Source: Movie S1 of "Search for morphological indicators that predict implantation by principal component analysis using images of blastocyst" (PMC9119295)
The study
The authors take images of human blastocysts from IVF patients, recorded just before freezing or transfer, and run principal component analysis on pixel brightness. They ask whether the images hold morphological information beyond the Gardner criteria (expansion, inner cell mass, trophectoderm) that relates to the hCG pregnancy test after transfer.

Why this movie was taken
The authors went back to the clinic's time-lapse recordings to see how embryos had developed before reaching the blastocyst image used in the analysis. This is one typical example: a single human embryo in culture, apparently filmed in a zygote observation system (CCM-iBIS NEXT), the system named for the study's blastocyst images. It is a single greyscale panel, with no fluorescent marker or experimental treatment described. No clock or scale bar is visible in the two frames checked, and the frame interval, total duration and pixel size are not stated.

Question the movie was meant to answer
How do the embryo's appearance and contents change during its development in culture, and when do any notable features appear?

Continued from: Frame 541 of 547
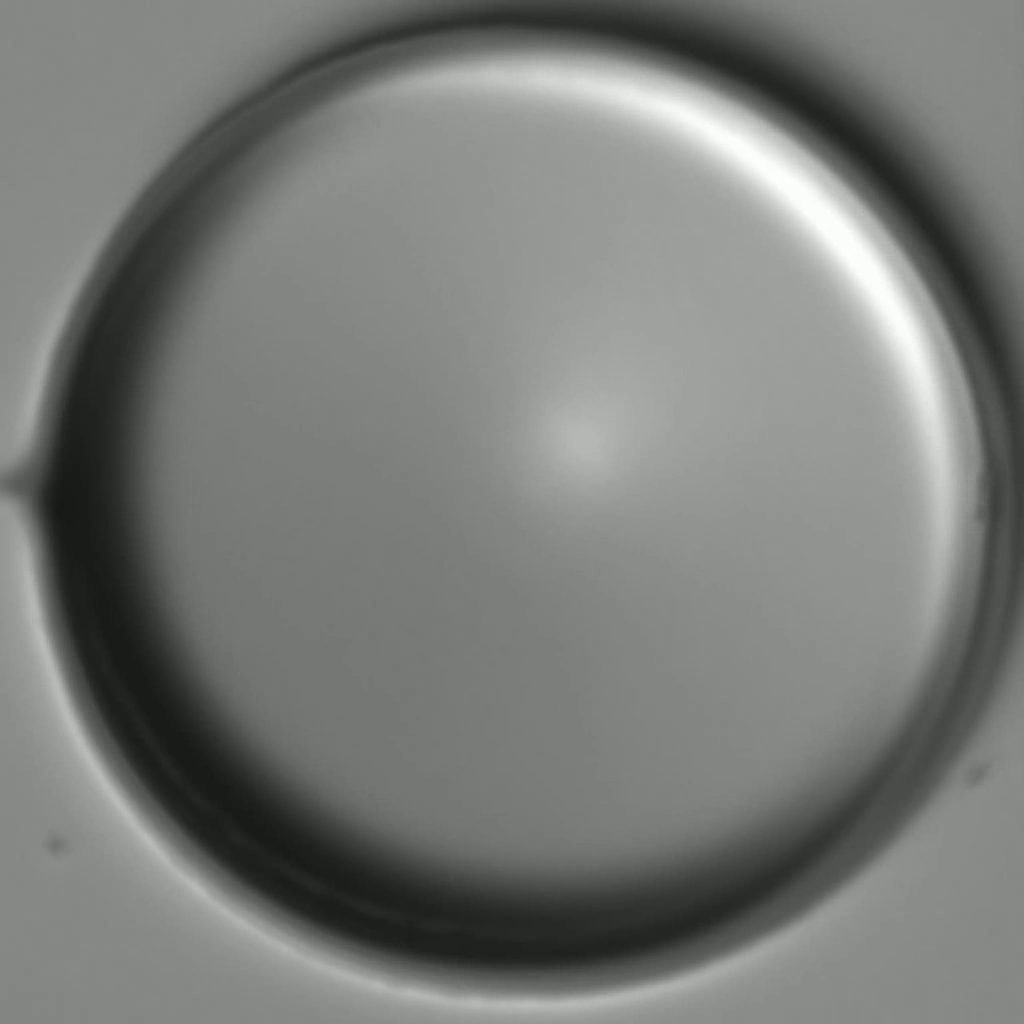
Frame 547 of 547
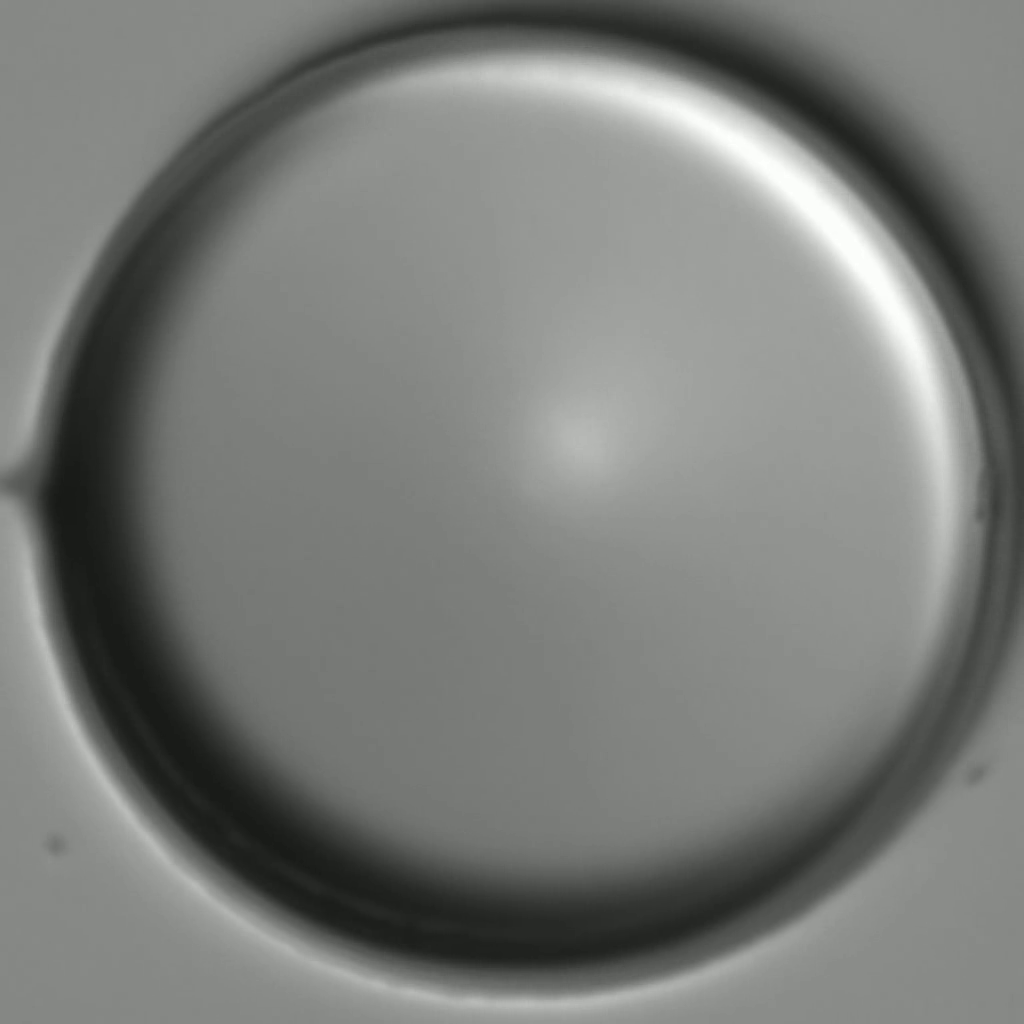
The embryo is still absent when the recording ends: from frame 541 to 547 the well holds no cells, zona or fragments, and nothing biological happens. The embryo was therefore not seen to return, which remains best explained by removal for freezing or transfer.

For the movie's question, the embryo's record runs from one cell to the expanded, unhatched blastocyst of frame 366. Its fragments arose early, beside the first furrow at frames 4 to 6, and more were shed in later divisions. Blastomere borders dissolved as it partly compacted around frames 283 to 295, leaving fragments and at least one cell outside, and fluid spaces opened from about frame 322. The internal clump was in view by about frame 351, and its strands toward the wall sharpened from frame 360, during expansion; whether it is inner cell mass, folded trophectoderm or trapped fragments is unresolved, as is any link between these features and implantation.

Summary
A human preimplantation embryo divides a large egg without growing, using maternal stores before its own genome takes over, then bonds its cells into a pumping epithelium. This one was a single cell at frame 1, with probable polar bodies, and was already in its first mitosis: it furrowed at frame 3, shed fragments by frames 4–6 and was two cells by about frame 9. Both cells divided at frames 48–52, and staggered waves followed at frames 127–139 and 226–268, separated by long interphases. By frame 281 small cells overlapped too much to count, with fragments mostly at the edge. Blastomere borders dissolved at frames 283–295, as in E-cadherin-driven compaction, leaving fragments and at least one cell outside; rounded outlines returned at frames 311–316. Spaces opened from about frame 322 and formed a large blastocoel by frame 339, probably through Na⁺/K⁺-ATPase-driven fluid entry. The embryo widened without collapsing, by about a tenth between frames 351 and 365, as the trophectoderm stretched and thinned the zona. The blastocyst was last seen, unhatched, at frame 366. The later blank fields (frames 367, 452–453) and empty wells most likely reflect its removal and dish handling.

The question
The movie answers this partly. It clearly orders the main changes: one cell (frame 1), cleavage with fragments (frames 3–9), further divisions (frames 48–268), partial compaction (frames 283–295), cavitation (frames 322–339) and expansion (frames 351–366). The contents went from evenly granular cytoplasm to crowded cells and fragments, then to a fluid cavity with a granular crescent and, by about frame 351, a clump whose strands toward the wall sharpened from frame 360. The frame interval is unstated; if this embryo were typical, with about 77 hours from two cells to a blastocyst pressing on its zona (PMC7365527), one frame would be very roughly a quarter of an hour. One focal plane leaves cell counts and the inner cell mass uncertain. Frames 367–547 add no developmental information, and one embryo cannot link any feature to implantation.

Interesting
First, the strands between the clump and the wall (frames 357–366) could be cytoplasmic bridges linking inner cell mass and trophectoderm, or cells stretched as the cavity grew. Such strings are common in human blastocysts and in one study went with higher pregnancy rates (PMC9366165). I am moderately sure they are real structures, but unsure what they are. Focal stacks, with membrane dye and NANOG and CDX2 staining in donated embryos, would tell.

Second, rounded outlines reappeared after compaction (frames 311–316), just before cavitation. This could be partial decompaction, or cells rounding for mitosis; my confidence is low. Chromatin and E-cadherin imaging in research embryos would separate these.

Third, fragments arose with the first cleavage, and the fragment-rich side later showed two layers, lobed material outside a smooth lining, before becoming the crescent, whose faint border suggests intact cells. Fragments may have been absorbed, hidden or displaced, or excluded cells may have joined the wall. I am confident of the early onset, but not of the fragments' fate. Three-dimensional tracking with membrane and DNA labels would follow it, and sequencing could test whether fragments carry chromosomes.

